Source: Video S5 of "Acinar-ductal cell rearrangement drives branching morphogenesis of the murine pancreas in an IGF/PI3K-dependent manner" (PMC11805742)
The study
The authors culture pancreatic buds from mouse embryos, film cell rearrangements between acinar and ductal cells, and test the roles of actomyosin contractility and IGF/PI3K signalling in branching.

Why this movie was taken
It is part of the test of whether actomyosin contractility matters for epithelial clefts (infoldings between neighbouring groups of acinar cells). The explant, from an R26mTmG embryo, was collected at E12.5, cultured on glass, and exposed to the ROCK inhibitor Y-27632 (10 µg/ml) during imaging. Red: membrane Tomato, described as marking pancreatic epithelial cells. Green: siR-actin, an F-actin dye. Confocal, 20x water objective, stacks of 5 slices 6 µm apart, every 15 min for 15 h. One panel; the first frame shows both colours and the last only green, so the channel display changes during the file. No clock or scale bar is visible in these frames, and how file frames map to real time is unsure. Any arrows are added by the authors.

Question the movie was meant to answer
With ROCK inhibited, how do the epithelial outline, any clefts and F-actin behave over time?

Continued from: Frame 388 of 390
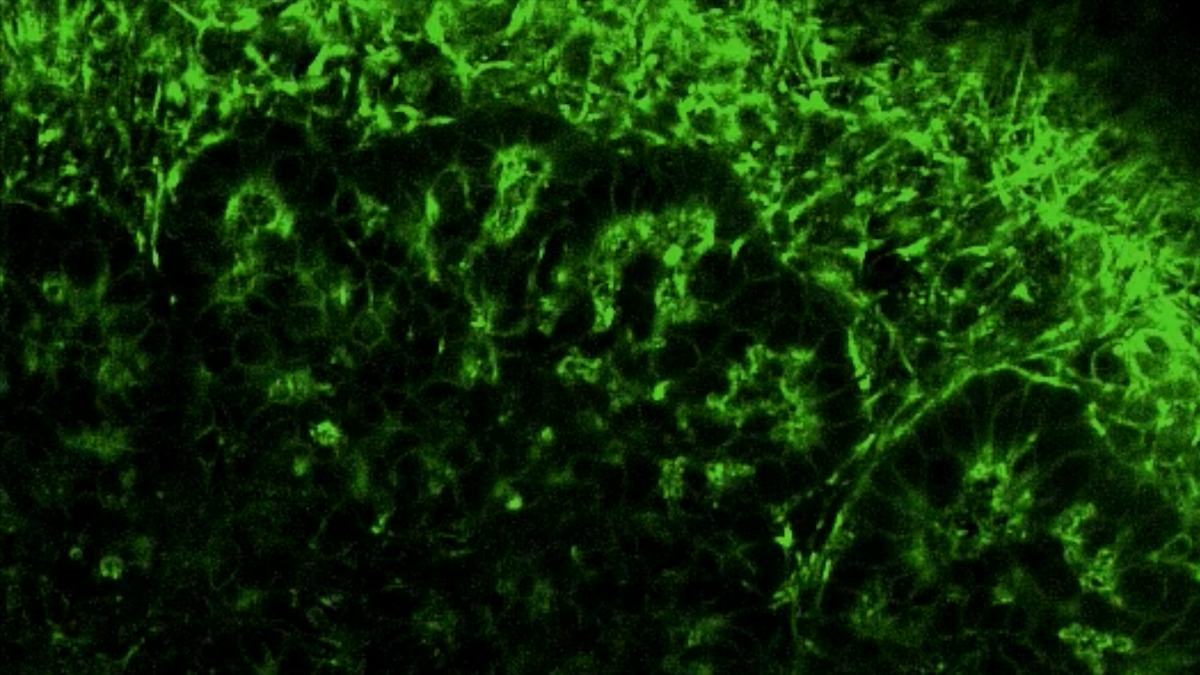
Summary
The embryonic pancreatic bud is a branching epithelium in mesenchyme: cells in rounded tips face apical lumens, and basal surfaces fold inward as clefts between tips. ROCK normally promotes myosin II tension in many epithelia, and here Y-27632 blocks it. The file plays one recording twice: 24 images with membrane Tomato to frame 240, then siR-actin alone from 241, starting at the second image. If each image is one 15-minute interval, only about 6 of the 15 h are shown.

Early on (frames 61 and 241), basal F-actin wraps lobed tips and lines three folds between the first four tips. The fold between the third tip and the small tip runs several cells deep to a bright teardrop-shaped cell. It sharpens, then loses its line from the inner end (by 106 and 282); the other two folds lose theirs by 151 and 327. The surface wedge then disappears (by 196 and 372) and the outline there is nearly straight by 235 and 388. The deepest cleft and the one on the first tip's far side persist. Apical F-actin remains throughout as lumens round up, shrink, split and reopen, so polarity outlasts the basal change.

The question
The movie answers this partly. Under ROCK inhibition the outline becomes smoother, three folds lose their basal lining and one cleft, initially several cells deep, is almost erased (frames 61, 106, 151 and 235; actin alone, 241, 282, 327 and 388). In the study's vehicle-treated explant the arrowed notch instead deepens over a similar number of images, with F-actin along its sides and Tomato-rich cells at its base, so the contrast supports a need for contractility. In salivary glands, Y-27632 likewise cut cleft depth by about 95% in 24 h [PMC3836695]. ROCK inhibition does not erase every cleft: two persist here, and a second treated explant keeps its main clefts. Cause is not proven: each condition is one or two explants, no pre-drug period is shown, tension is not measured, and focal shift, growth or mesenchymal pushing could contribute. Mesenchymal siR-actin dims by over a third here and falls in the vehicle control too, so basal fading alone is weak evidence; loss of the Tomato-marked folds is stronger. The replay is not an independent repeat.

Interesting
1. Clefts differ in resistance. Those holding F-actin strands stay while narrow folds between tips vanish. Trapped mesenchyme or matrix may prop the survivors open. The difference is clear here; the explanation is a guess. Test: stain laminin and mesenchymal markers, then digest matrix or ablate cells within clefts during ROCK inhibition.

2. The erased cleft fails from its inner end, where a bright teardrop-shaped cell loses its link to the notch within a few images. It may be a ductal cell that anchors the fold by contraction. I am fairly sure of the order, which Tomato and F-actin share, but not of the cell's identity. Test: label ductal cells, image myosin with finer z-steps, cut the link by laser, then wash out the drug.

3. Lumens in neighbouring tips go through similar changes at different times: irregular, round, then collapsed, with some reopening. Fluid flow between connected lumens or ROCK-independent actin could drive this; in pancreatic organoids, lumen shape depends on pressure and proliferation [PMC12807866]. I am confident that apical F-actin reorganises, but less sure that lumen volume changes. Test: track lumens in 3D with an apical marker, with and without Y-27632 or blocked fluid secretion.

